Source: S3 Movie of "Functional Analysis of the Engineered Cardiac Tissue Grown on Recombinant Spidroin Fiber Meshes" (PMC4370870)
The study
The authors grow ventricular heart muscle cells from 1-3 day old Wistar rats on electrospun meshes of recombinant spider silk protein (spidroin), and test cell attachment, contraction and electrical excitation in the resulting layers.

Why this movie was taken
It is one of two optical mapping recordings of a composite sample. Half of a round cover glass (12 or 22 mm across) carries fibres of rS2/12-Linker-RGDS spidroin, the other half is coated with fibronectin, and cells are seeded over both. The 4-5 day old layer is loaded with the calcium indicator Fluo-4 and stimulated at a point with a platinum electrode, at room temperature. The signal is filtered in time and blurred in space; the frames are in false colour, with no colour key. Which half is on which side, and which half is stimulated here, is not certain. The camera ran at 68 frames per second; whether every frame was kept is not stated. No clock or scale bar.

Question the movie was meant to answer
Does excitation spread through the cell layer, and how does its conduction compare between the two halves?

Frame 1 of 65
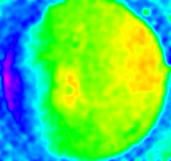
This is a sheet of neonatal rat ventricular cells, cultured 4-5 days on a round cover glass, half on RGDS-bearing spidroin fibres and half on fibronectin. In such sheets, a stimulated myocyte depolarizes as sodium channels open, and current passing through gap junctions brings its neighbours to threshold. L-type calcium channels then admit calcium, which triggers release from the sarcoplasmic reticulum and drives contraction. Fluo-4 reports that calcium rise, which follows the action potential and outlasts it, so its leading edge marks arriving excitation while its slow decay marks recovery. The experiment asks whether point-paced excitation crosses the sheet, and whether fibres, by changing cell density, alignment or coupling, alter its speed or direction.

Most cells lie toward one end of the signal scale, furthest along in a broad zone near the curved rim and in a smaller patch toward the opposite side. On that side the signal passes through a ragged fringe to a thin crescent at the far rim, which lies toward the other end. The cell-free bath reads between the two, so the processed signal is probably each point's deviation from its own average, and standing apart from the bath need not mean high calcium. The crescent could be the last cells still emptying after a beat, or the last still at rest; the fringe could also be a border between substrates. One filtered frame without a key cannot decide, so conduction is not yet shown.

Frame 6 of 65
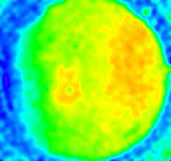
Calcium is probably still draining after a beat, last of all from cells along the far rim. Their ragged fringe draws back toward that rim by about 1.3% of the disc's width per frame and the crescent shrinks to a sliver, while Fluo-4 signal across most of the disc drifts the same way in smaller steps. A slow, patchy drift without a steep edge fits removal by SERCA and sodium-calcium exchange better than an arriving wave, where calcium entry and release should give an abrupt front. This also weakens my alternative of a fixed substrate border at the fringe. Without a key, the direction of the scale remains an inference.

Cells near a small notch in the curved rim are ahead of the rest: they reach the most relaxed level around frames 4-5 and turn back slightly by frame 6. That could be the first sign of a new beat there, although time filtering may make it appear early. Middle cells are still falling. A patch of the most relaxed cells toward the far side keeps its place, which suggests a local difference in clearance, cell density or dye. The pacing site and any difference between substrates remain unresolved.

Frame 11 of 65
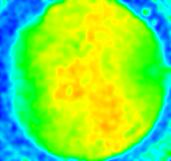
A new beat is starting in cells at the notch while the far side of the sheet still relaxes. Fluo-4 signal there turns away from its most relaxed level and by frame 11 has covered about a fifth of its full swing, and the change widens as an arc into neighbouring tissue. Meanwhile the middle and one flank of the disc settle to the most relaxed level, and the former far-rim crescent drains until the circular outline is filled. Opposite changes at the two rims rule out one uniform drift over a fixed gradient.

A rise that begins at one focus and spreads outward fits point stimulation: myocytes there probably depolarize first, admit calcium and recruit their neighbours through gap junctions. The electrode cannot be identified, so a spontaneous pacemaker remains possible. The far-rim decay fits continuing calcium removal through SERCA and sodium-calcium exchange, in cells that were excited last in the preceding beat. No abrupt delay marks a substrate border, but the new rise has not yet travelled far.

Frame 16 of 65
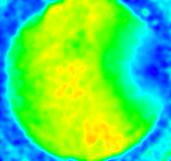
Excitation is spreading inward from the notch as a broad crescent, and calcium there is climbing steeply. By frame 16 Fluo-4 signal at the notch has covered about half of its swing, changing roughly four times faster per frame than the far-rim cells, which are still relaxing. That contrast fits fast entry and sarcoplasmic reticulum release at one end of the sheet and slow removal at the other. Between them, cells in the middle reach their most relaxed level around frame 13 and then begin to turn, so activation reaches the tissue in sequence, as expected of a travelling wave.

The spread is uneven. Cells along one flank of the near rim respond sooner than those at the same distance toward mid-disc or along the other flank, where the most relaxed cells now remain. Cell alignment, denser tissue or better coupling on the leading flank could cause this, perhaps through the substrate, but neither half can be assigned. Filtering in time and space blurs the leading edge, so its outer limit is not yet a conduction velocity.

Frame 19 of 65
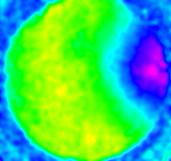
The beat now reaches well into the sheet, and cells near the notch, probably the first excited, are furthest through their upstroke. Their Fluo-4 signal changes steeply around one focus just inside the rim, and that zone widens as a smooth arc into the disc. The half-risen front advances about 4% of the disc's width per frame, and the middle loses its most relaxed patches as cells there begin to rise, while the far rim still drains slightly. A focus with arcs around it fits pacing close by, with gap-junction current recruiting cells in order of distance.

Cells at the notch have passed through the level of the cell-free bath, as expected if the processed signal shows deviation from each point's own average; it cannot give absolute calcium, and the patches I linked to density or loading may partly reflect timing.

An island of cells above mid-disc rises ahead of the main front, probably activated slightly early or with a signal that crosses the scale sooner. The front bends smoothly, with no step marking a substrate border.

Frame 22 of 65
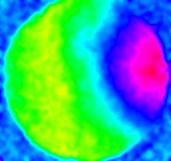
The cells around the notch are in the full upstroke of a new beat, and excitation is spreading from them into resting tissue. A steep change from one focus, spreading as a smooth arc, fits paced depolarization and calcium release, whereas the ragged, slow drift at the far rim fits calcium removal. The scale has no key, so this direction is still an inference.

Fluo-4 signal keeps changing at the focus while the front advances roughly 15% of the disc's width, so calcium is still building behind the front as gap junctions recruit cells ahead. The far rim barely drifts, as expected of cells finishing recovery. The island above mid-disc has joined the front as a bulge, probably activated slightly early. The arc shows no clear step at a substrate border, but it has yet to cross the far half.

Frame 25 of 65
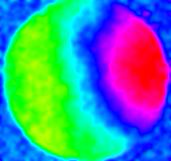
The new beat is still recruiting resting cells: the front moves roughly a tenth of the disc's width further from the notch, most likely as gap-junction current brings cells ahead to threshold. The rise also extends along the near rim in both directions. Fluo-4 signal moves toward the extreme of the palette over a widening area behind the front, consistent with sarcoplasmic reticulum release still building there, though saturation could hide a peak. Cells at the far rim scarcely change, so the front has not reached them.

Spread is uneven. The early island is being absorbed as a forward bulge on one flank, and along that flank of the near rim the front has covered distance about 1.4 times faster than toward mid-disc. Cells beside the rim on the other flank are not truly delayed: they rise about as soon as cells equally far from the focus toward mid-disc, and stay low mainly because they are farther away. In related monolayers on aligned nanofibres, waves run 1.4-2.6 times faster along the fibres than across them (PMC5554264). Cell alignment could therefore explain the leading flank, as could density or coupling; nothing here shows which.

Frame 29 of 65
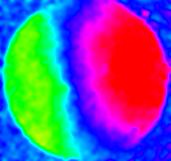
The paced beat has now recruited more than half the sheet, and its front has just crossed the middle of the disc and slowed there. Around frames 25-27 the half-risen front covers about 4% of the disc's width per frame; by frame 29 it covers about 2%. The change comes close to one straight line across the disc near its centre, on both sides of the disc and in the middle, which is what a border between two substrates would do. If every frame was kept, 4% per frame is about 3 cm/s on a 12 mm glass and 6 cm/s on a 22 mm one, slower than the 10-14 cm/s reported for other neonatal rat sheets with few non-conducting cells (PMC6438583). One small pocket at the near rim still trails its neighbours, perhaps where cells are sparse or poorly coupled.

Behind the front, Fluo-4 signal reaches the palette's extreme over a widening area, consistent with calcium release still building or holding while cells ahead are recruited. At the leading edge, the gradient steepens and one blunt point of unactivated tissue holds back, as expected where cells take longer to bring their neighbours to threshold. Most far-rim cells have yet to show a clear rise.

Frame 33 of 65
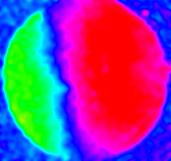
The cells excited first are probably passing their calcium peak while the beat is still recruiting the far part of the sheet. Fluo-4 signal backs off from the palette's extreme at the notch, then along the near rim, as release wanes and SERCA and sodium-calcium exchange begin to win. First to rise, first to decline is the expected order, which supports reading this as an upstroke. The farther flank of the near rim has now joined the rise.

The leading edge covers only about 1-2% of the disc's width per frame, half its speed or less before mid-disc, and the gradient steepens into a nearly straight front. The blunt point barely moves as cells on both sides are recruited, suggesting a local delay from poor coupling or sparse cells. Slowing that set in along one straight line favours a substrate border, with slower conduction beyond it; filtering alone would not halve the speed at one place. Far-rim cells have only begun to drift in the activation direction.

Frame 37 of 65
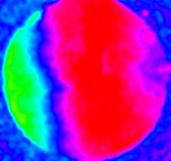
Excitation is entering the last part of the sheet while recovery spreads from the notch, so the beat now crosses the tissue as a band of high calcium with a rising front and a falling back. Fluo-4 signal drops further around the notch, and the decline widens as an arc, probably as SERCA and sodium-calcium exchange outpace waning release. Cells along one flank of the near rim hold near their peak, and those farther along still rise, as later activation predicts.

The leading edge moves about 2-3% of the disc's width per frame, still well below its speed before mid-disc, so conduction in the far half is probably slower throughout and not merely held up at a border. The zone at the palette's extreme stops advancing along a nearly straight line near mid-disc, close to where the front slowed; cells beyond it peak at a lower processed signal. Two different properties changing at one straight line strengthen the case for a substrate border. The blunt point has smoothed out at the very front, but a dent persists at almost the same spot in the later rise, probably where excitation passes around poorly coupled or sparse cells. A thin strip on one far-rim flank trails its neighbours, and the remaining far-rim cells barely change.

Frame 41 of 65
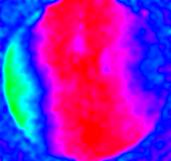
The beat has nearly finished recruiting the sheet, while cells excited first are now well into recovery. Cells at the notch fall back through the same Fluo-4 levels they crossed on the way up, in reverse. That supports a calcium transient rising and falling rather than palette wrap-around, and fits SERCA and sodium-calcium exchange removing calcium.

The front covers only about 1.5-2% of the disc's width per frame, and the least-activated cells shrink to a thin crescent at the far rim, itself beginning to shift. Beyond mid-disc the front has therefore held about half its earlier speed, perhaps through weaker coupling, more non-conducting cells or another cell alignment on the second substrate. The dent in the front fills in, so its cells were delayed, not blocked.

Calcium is leaving its peak across much of the middle. The early island declines ahead of its neighbours, as early activation predicts. A second patch, nearer the notch, also turns back while surrounding cells stay higher, probably because its transient is smaller or shorter.

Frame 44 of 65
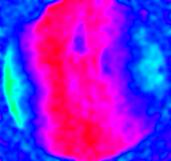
Recovery now dominates the sheet while the last cells at the far rim are still being excited. Fluo-4 signal falls further around the notch, and the decline spreads across the near half at roughly 2-3% of the disc's width per frame. The front still gains about 2%, thinning the unactivated crescent. The highest calcium has shifted into a band behind that front, with a remnant on the farther flank of the near rim, as expected if cells recover in the order they fired.

Recovery is patchier than activation. Gap-junction current coordinates neighbouring cells' upstrokes, whereas each cell clears calcium largely through its own SERCA and sodium-calcium exchange. The early island now reads about as low as the second patch, although the front reached it about three frames later. Timing alone therefore cannot explain it; both patches peaked lower than their neighbours, so their transients are probably smaller or shorter, perhaps from sparser or poorly loaded cells. Neither patch is the border itself, and nothing shows which half carries the fibres.

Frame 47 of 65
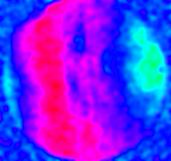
Cells around the notch are approaching diastolic calcium as the last far-rim cells join the beat. Fluo-4 signal at the notch falls to about the level the unactivated far-rim crescent held three frames ago, while that crescent rises and thins to a faint strip. The front still advances about 2% of the disc's width per frame, so excitation seems to reach essentially the whole sheet.

Across the middle, calcium falls quickly and almost in place, with several elongated patches dropping first, probably where transients are smaller or shorter. The remaining high band ends on its recovering side along a nearly straight line spanning much of the disc, which barely moves while the cells on its notch side decline. A passing wave tail should keep shifting. This line lies close to where the front had halved its speed around frames 25-29, so it probably marks the substrate border: cells beyond it were reached by slower conduction and so are still high. A local density change along the same line could look similar, and the line does not say which side carries fibres.

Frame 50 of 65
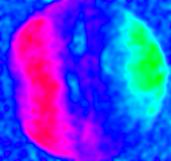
The wave is leaving the sheet: cells near the far rim reach high calcium while the near half and middle return toward rest. The activation edge still advances about 2% of the disc's width per frame. The last low strip fades to bath level but shows no strong peak, so full activation there is not established.

Around the notch, Fluo-4 signal falls further and the low zone spreads along the rim, consistent with continued SERCA and sodium-calcium exchange. Middle cells decline together rather than behind a sharp tail, with the later-activated flank last. Elongated patches stay ahead of their neighbours and keep fixed, sharp outlines, favouring local differences in cells or dye signal over a moving wavefront.

The straight recovering edge has left the line where it stood and now retreats toward the far rim, by about 2% of the disc's width per frame in the middle and faster at one end. Recovery is thus entering the far half at about the pace activation did. The edge paused at the border because cells beyond it fired progressively later, so its departure does not count against a substrate border there.

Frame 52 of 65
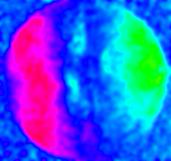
The beat now reaches the far edge of the sheet while recovery takes over behind it. Fluo-4 signal rises in the last cells along the far rim, so the strip that showed no strong peak at frame 50 does activate, and conduction across the whole disc is better supported, although blur at the edge may add to this rise.

Across the middle, calcium falls in both frames and almost everywhere at once, consistent with SERCA and sodium-calcium exchange clearing each cell locally. The elongated patches fall further within the same outlines, and the later-activated flank is now losing its last high signal. Around the notch, the decline continues and widens, so those cells have not yet settled at diastolic calcium.

The recovering edge of the high band now retreats toward the far rim along most of its length, fastest on one flank. Staggered recovery behind a slow wave explains this movement. The edge itself is therefore no fixed structure, whereas the line near mid-disc where the front slowed and where the edge had paused still fits a substrate border.

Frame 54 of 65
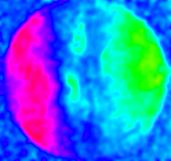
The last high-calcium cells are now being squeezed between activation finishing at the far rim and recovery advancing from behind. Fluo-4 signal still rises slightly in the outermost cells there, while the core of the band starts to fade, so the transient has probably peaked across most of it. The band's recovering edge retreats about 2% of the disc's width per frame, close to the rate of the activation front, and faster at one end. That fits cells recovering roughly in the order they fired, with transients of similar length.

Middle cells keep falling together, and the pocket on the late-activated flank loses its remaining high signal. The elongated patches drop further, and their outlines do not move. One sharp-edged zone of faster recovery nearer the notch also stays put while cells on both sides decline, which points to a fixed local difference in cells or dye. Around the notch the fall continues in smaller steps, perhaps nearing diastolic calcium, though palette steps may be unequal.

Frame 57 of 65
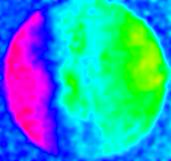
The last-excited cells at the far rim are now at or near their calcium peak, while recovery takes over nearly everywhere else. Fluo-4 signal still rises along the outermost strip but fades through the core of the band, so the highest calcium shifts to the rim itself, as expected where the beat runs out of resting cells to excite.

The band narrows unevenly: its recovering edge retreats about 1% of the disc's width per frame in the middle, about 2% where a dent cuts in on one flank, and faster at the opposite end. Those cells probably clear calcium sooner, or had smaller transients.

Middle cells show the largest fall, almost in unison, through SERCA and probably sodium-calcium exchange. The elongated patches still lead, but their neighbours are catching up, and the sharp-edged zone nearer the notch is losing its outline. That favours different recovery timing over a fixed signal offset, though uneven palette steps could hide contrast. Notch cells drift down only slowly, consistent with approaching diastole.

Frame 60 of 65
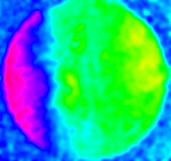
Recovery has reached the last-excited cells, so the beat is now mostly ending rather than spreading. Along the far rim, Fluo-4 signal falls through most of the high band, and peak calcium survives only in a thin outermost strip that holds or rises marginally. The band's recovering edge retreats about 1-2% of the disc's width per frame, somewhat faster toward one end.

That edge is ragged: a narrow tongue of recovered cells deepens toward the rim in the same place. Probably, small groups clear calcium sooner or have smaller transients. A ragged fringe closing on a far-rim crescent resembles the first frames, as expected if those showed the same phase of decay.

Middle cells keep falling together as SERCA and sodium-calcium exchange continue, and the later-activated flank still trails. Notch cells decline further, so diastole is not yet settled. The line near mid-disc no longer stands out in this late decay. Its two sides differed most in front speed and in how long calcium stayed high: about 30 frames at half height on the notch side against about 26 beyond it. Saturation could lengthen the first figure.

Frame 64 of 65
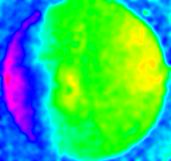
The beat is ending at its last outpost: nearly all cells along the far rim are now past their calcium peak, including the outermost strip that was still holding at frame 60. Fluo-4 signal stays near its maximum in only a small spot on that rim, while the high band thins to a crescent and shortens at one end. Its inner edge retreats about 2-3% of the disc's width per frame, faster than before, probably because these cells clear calcium together as much as in sequence.

The middle and the trailing flank fall further, and the elongated patches stay ahead in place. Notch cells also still decline, with no new upstroke there, so diastole is incomplete. The sheet now closely resembles its state in frame 1 but is about three frames short of it, so one cycle lasts about 67 frames, close to 1 s at 68 frames per second. That would fit pacing at 1 Hz with every frame kept, though the pacing rate is not given.

Excitation therefore crosses the whole sheet, about twice as fast in the half containing the focus as in the other. Which half carries the fibres remains unidentified.

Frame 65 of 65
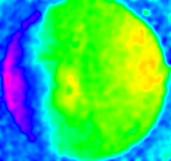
The sheet is still relaxing, and one frame takes that recovery only slightly further. Fluo-4 signal falls along the far-rim crescent, whose inner edge draws back by roughly 1-2% of the disc's width and whose ends fade. Only a small spot on the rim stays near the maximum, so these last-excited cells are probably still clearing calcium through SERCA and sodium-calcium exchange. Around the notch, the most recovered zone widens with no sign of another upstroke, so the next paced beat has not begun there.

Over the whole movie, one beat travels from the notch to the far rim in about 34 frames, half a second at 68 frames per second, and recovery follows in broadly the same order. That supports electrical continuity across the sheet, including across its middle. The front ran at about 4% of the disc's width per frame in the half with the focus and about 2% in the other, changing at a straight line near mid-disc, most likely the substrate border. The half with the focus therefore conducts about twice as fast, but nothing in this recording says whether that half carries spidroin fibres or fibronectin.

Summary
In this ventricular sheet, gap-junction current from excited myocytes brings resting neighbours to threshold. Calcium entry and sarcoplasmic reticulum release then produce the transient reported by Fluo-4. The scale carries no key, but its direction is well supported: each cell moves one way about twice as fast (8 frames) as it returns through the same levels (14 frames), and the fast change spreads smoothly from one focus. Times assume 68 frames per second with none dropped.

Frame 1 catches the end of a beat, which finishes decaying last at the far rim. From about frame 6 (0.09 s), calcium rises in cells at the notch. The front passes mid-disc around frames 25-27 (0.37-0.40 s) and reaches the far rim around frames 47-52 (0.69-0.76 s). Notch cells turn toward recovery near frame 29 (0.43 s), probably through SERCA and sodium-calcium exchange, and far-rim cells from about frame 60 (0.88 s).

Frame 65 falls slightly short of the state in frame 1, so one cycle lasts about 67 frames, close to 1 s, which would fit 1 Hz pacing. Even the noise in the cell-free bath repeats between these frames, so the movie is probably one averaged or cyclically filtered beat.

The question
Excitation spreads through the whole layer: one continuous front leaves the notch and reaches the far rim without block. The focus is probably the pacing site, although a spontaneous pacemaker would look similar.

The halves differ. The front runs at about 4.1% of the disc's width per frame on the notch side and 1.9% beyond mid-disc, roughly 3.3 and 1.6 cm/s on a 12 mm glass or 6 and 3 cm/s on 22 mm. The change falls close to a straight line near mid-disc, where calcium transients also become shorter (about 30 to 26 frames at half height; saturation may exaggerate this) and lower. This is most likely the substrate border. In the companion recording, which probably shows the same sample, the wave starts in the slow half and speeds up on crossing, averaging about 1.8 then 4.3% per frame. Speed therefore goes with the half, not with distance from the focus. The border does not stop conduction either way. Which half carries the fibres is not shown.

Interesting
1. Conduction halves at one line. Other neonatal rat sheets show a twofold slowing when about 70% of cells do not conduct (PMC6438583), and nanofibre sheets conduct 1.4-2.6 times slower across the fibres than along them (PMC5554264). The slow half could have more fibroblasts, crosswise alignment or weaker coupling. I am confident of the difference, not of its cause. Staining for α-actinin, vimentin and connexin-43 on both sides, with a transmitted-light image of the fibres, would test this.

2. Along one flank of the near rim the front runs about 1.4 times faster than toward mid-disc (frames 14-21), while the other flank matches mid-disc. Cell alignment could cause this; my confidence is moderate. Pacing from several sites and mapping cell orientation would test it.

3. The activation front is smoother than recovery, and elongated patches recover ahead of their neighbours (frames 41-52). They peak lower, so their transients are probably smaller or shorter, through sparse cells, fibroblasts or uneven dye. The same pattern appears in frames 1 and 65, but if these belong to one averaged beat that is no independent repeat. Unfiltered traces over several beats, with partial SERCA inhibition, could separate clearance from dye or density.

